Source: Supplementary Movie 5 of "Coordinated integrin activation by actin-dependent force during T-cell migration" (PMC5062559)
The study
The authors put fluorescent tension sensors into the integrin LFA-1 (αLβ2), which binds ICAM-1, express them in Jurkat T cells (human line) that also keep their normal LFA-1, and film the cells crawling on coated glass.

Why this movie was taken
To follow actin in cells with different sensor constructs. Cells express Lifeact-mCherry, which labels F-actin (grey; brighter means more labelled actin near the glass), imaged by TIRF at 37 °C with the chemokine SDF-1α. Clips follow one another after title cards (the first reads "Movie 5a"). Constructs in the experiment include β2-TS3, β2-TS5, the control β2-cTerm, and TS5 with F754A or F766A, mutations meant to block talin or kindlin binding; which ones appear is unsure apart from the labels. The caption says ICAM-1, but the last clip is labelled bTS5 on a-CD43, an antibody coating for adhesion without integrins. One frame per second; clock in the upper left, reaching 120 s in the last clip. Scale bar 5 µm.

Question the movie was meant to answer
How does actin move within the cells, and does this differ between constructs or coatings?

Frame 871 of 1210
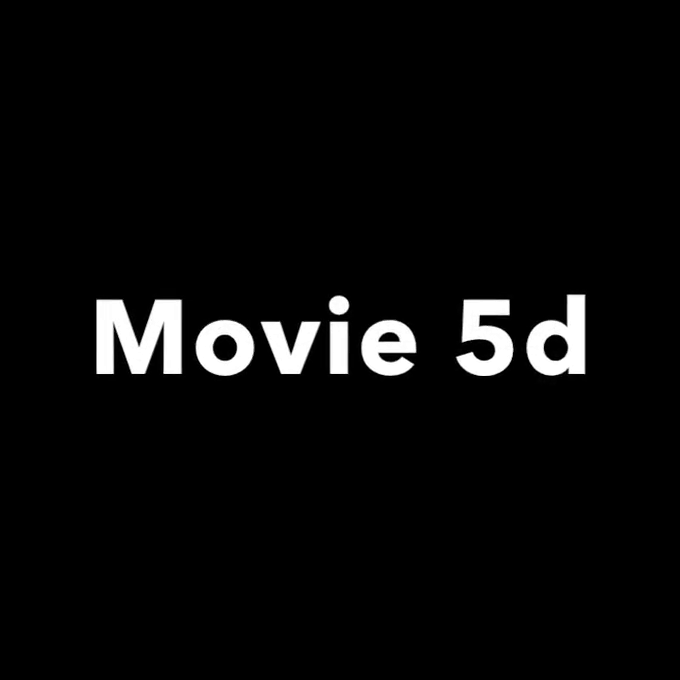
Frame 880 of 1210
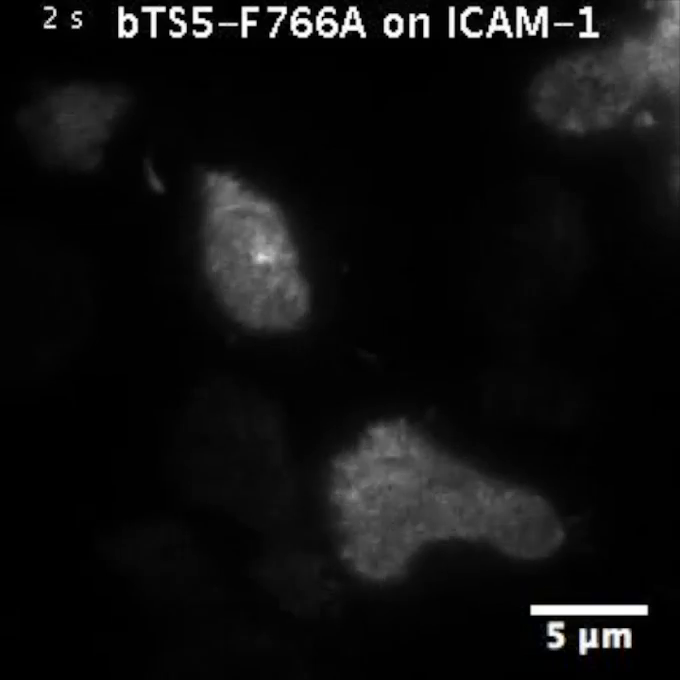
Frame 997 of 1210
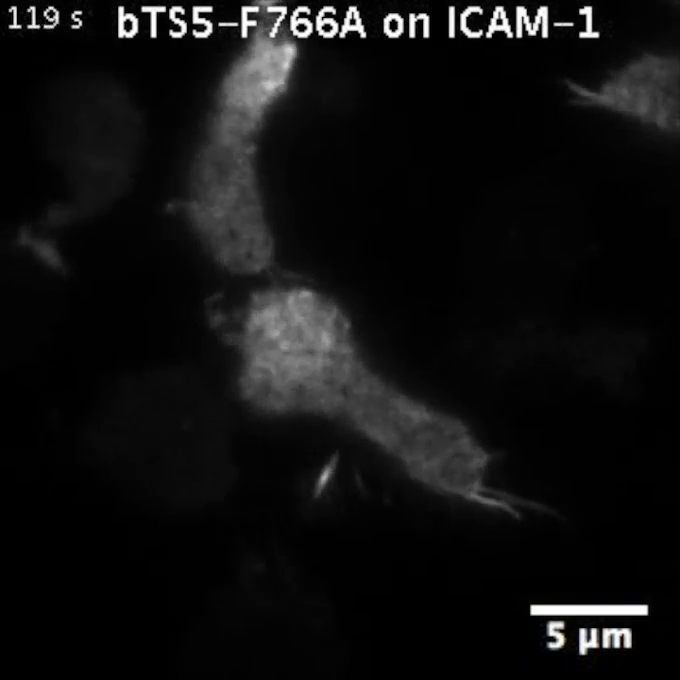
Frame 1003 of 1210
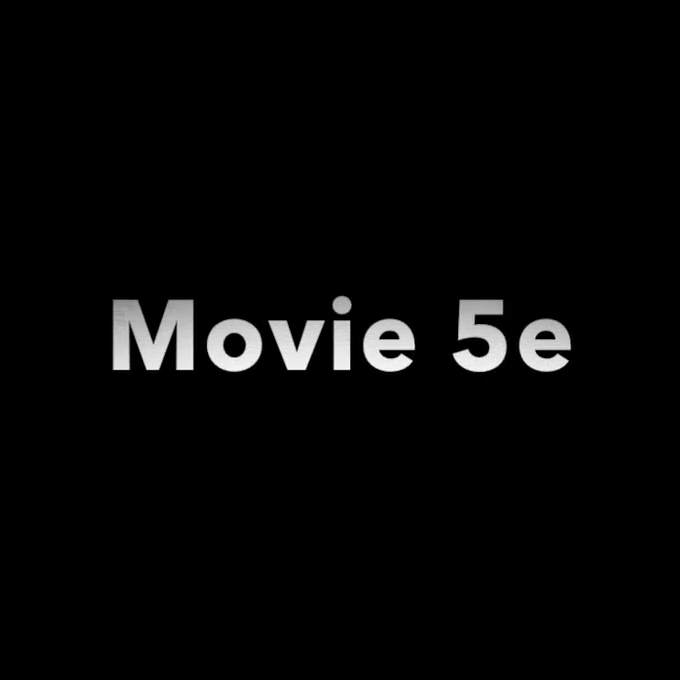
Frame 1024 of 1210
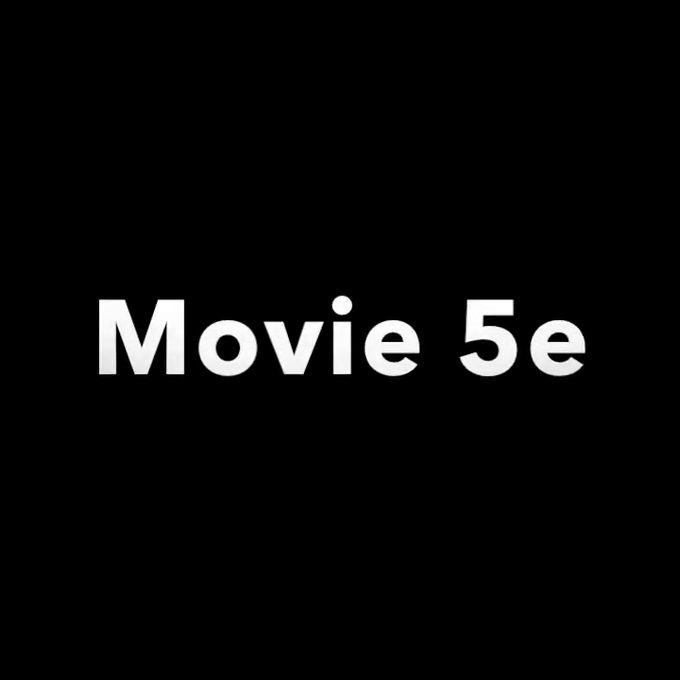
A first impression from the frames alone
One cell on ICAM-1 goes from slipping to gripping as it makes its fastest advance. Seen, from the earlier notes: front meshwork streams rearward at about 60-80 nm/s for the first minute, as fast as or faster than most flow on anti-CD43, then falls to about 30 nm/s by 77 s while the winning lobe advances about 4 µm between 65 and 98 s. The narrow tail retracts in the same period. Inference: a clutch may engage within one cell, or loss of the competing second lobe or of myosin tension may slow the flow. High slip on ICAM-1 shows that ligand alone does not guarantee grip.

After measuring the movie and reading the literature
Actin slows as cell turns; grip not shown
In one crawling T cell the backward drift of actin at the front slows over two minutes, but the slowing does not line up with the fastest advance, part of which is a flap of the cell touching down on the glass, so a switch from slipping to gripping is not shown.

What could not be tested comes first: grip needs a tension or adhesion signal, flow at the original 1 s rate and more cells. None is available. Everything below rests on 1 cell and 1 turn.

The first reader saw actin stream rearward fast in a T cell carrying the kindlin-site mutant sensor, then slow as one lobe won, and suggested a clutch engaging during its fastest advance. The slowing is real; the coupling is not as described.

In the winning lobe, rearward flow is about 54 nm/s for 29 s while the edge is stalled, then 14-23 nm/s while the edge advances at 70-100 nm/s, from 29 to 74 s. The lobe was thus advancing 35 s before the reader's window. If a clutch merely converted flow into advance, edge speed plus flow would stay constant; it rises from 33-40 to 85-123 nm/s, suggesting more assembly. After 77 s flow rises to 44 nm/s, then falls to 7 nm/s with the edge standing still: slow flow without protrusion, the reader's own refuting case. Flow deeper in the lobe goes down, up and down again.

Part of the advance is not continuous edge growth. At 74 s a bright strip lies about 1.5 µm beyond the contiguous edge across a dark gap, which has filled by 83 s. I infer that a raised lamellipodium came down beside a neighbouring cell. The tail retracts at 62-86 s.

Evidence against my reading: flow does drop just when the lobe starts out, as a clutch would give. My tracker passes synthetic tests and ranks both mutants above wild type, but does not reproduce the fast published flow on anti-CD43. A negative edge-flow relation near the rim in 5 of 5 clips fades deeper in the 4 testable clips, so edge-bound texture may bias flow low during advance. Only 2 of 24 protruding samples in this clip had flow above 30 nm/s.

The source paper plots this same cell: its Fig. 6a kymograph runs along this lobe and shows stall, advance and step (matched to a check by inference). Its text gives only pooled flow (-118 nm/s) and notes that wild-type integrin remains. Slowing within a cell on adhesion is known (PMC2535565); so are slower flow on ICAM-1 than on anti-CD43 (PMC5725580) and fast flow on ICAM-1 with anti-CD3 (PMC5778112).

Best reading: ordinary turning with rising assembly and a landing flap (about 0.6). A clutch switch remains possible (about 0.1).

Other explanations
1. Clutch engages (slip to grip), 0.1. For: flow in the winning lobe falls as advance begins at about 29 s. Against: sum not constant; flow rises after landing; last slow phase gives no advance; deeper flow recovers. Missing tests: tension or adhesion signal, 1 Hz flow, more cells; none can be run here.
2. Losing lobe or myosin tension lets go, 0.12. For: lower lobe retracts at 44-74 s, tail at 62-86 s. Against: the flow drop at about 29 s comes first. No myosin readout.
3. Measurement (3 s aliasing, edge-bound texture, turning axis), 0.18. For: 6 s lag fails; the edge relation fades with depth in 4 of 4 testable clips; strong sideways flow; my upper-quartile speed on anti-CD43 (46 nm/s) equals that of TS5 on ICAM-1 (46), whereas the paper finds -182 against -13 nm/s, so fast flow is probably missed. Against: synthetic shifts recovered; both mutant clips rank faster than wt (82 and 61 against 39 nm/s); the published kymograph shows slanted streaks too.

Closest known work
Nearest: PMC2535565 (Alexandrova 2008, opened in passages): inside single spreading cells, new adhesions turn fast flow slow within seconds and the lamellum advances. Same: fast-to-slow change with advance. Differs: adhesions were imaged (194 events, 8 cells) and these were not migrating T cells.
PMC5725580 (Nordenfelt 2017, opened): Jurkat on ICAM-1, anti-CD43 (71 nm/s) or both (34 nm/s); ICAM-1 slows flow between cells, no switch in time.
PMC5778112 (opened in passages): Jurkat on anti-CD3 with ICAM-1 still flow at 85-95 nm/s, so fast flow on ICAM-1 is already in print.
PMC5062559 (source, opened): same cell's kymograph, pooled speeds.
PMC3391238 (αLβ2 clutch in CHO cells): opening of abstract only.
Left as new: only the time course in one F766A cell, without a mechanism.

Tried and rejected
Edge-flow correlation as proof that the relation is general: present near the edge in 5 of 5 clips, but absent or weak deeper (F766A -0.11, F754A -0.15, wt -0.10, TS5 0.02; anti-CD43 only 3 samples), so withdrawn as support. Whole-cell median flow mixes lobes and tail. First edge tracking lost the lobe after 86 s; a capped outer edge was used after 77 s, so late edge speeds are approximate. Component labelling failed to show the gap; the line profile did. Lower-lobe early flow has very wide bootstraps and is unused. Checks printed nothing and were rerun. Full-rate copy unavailable.

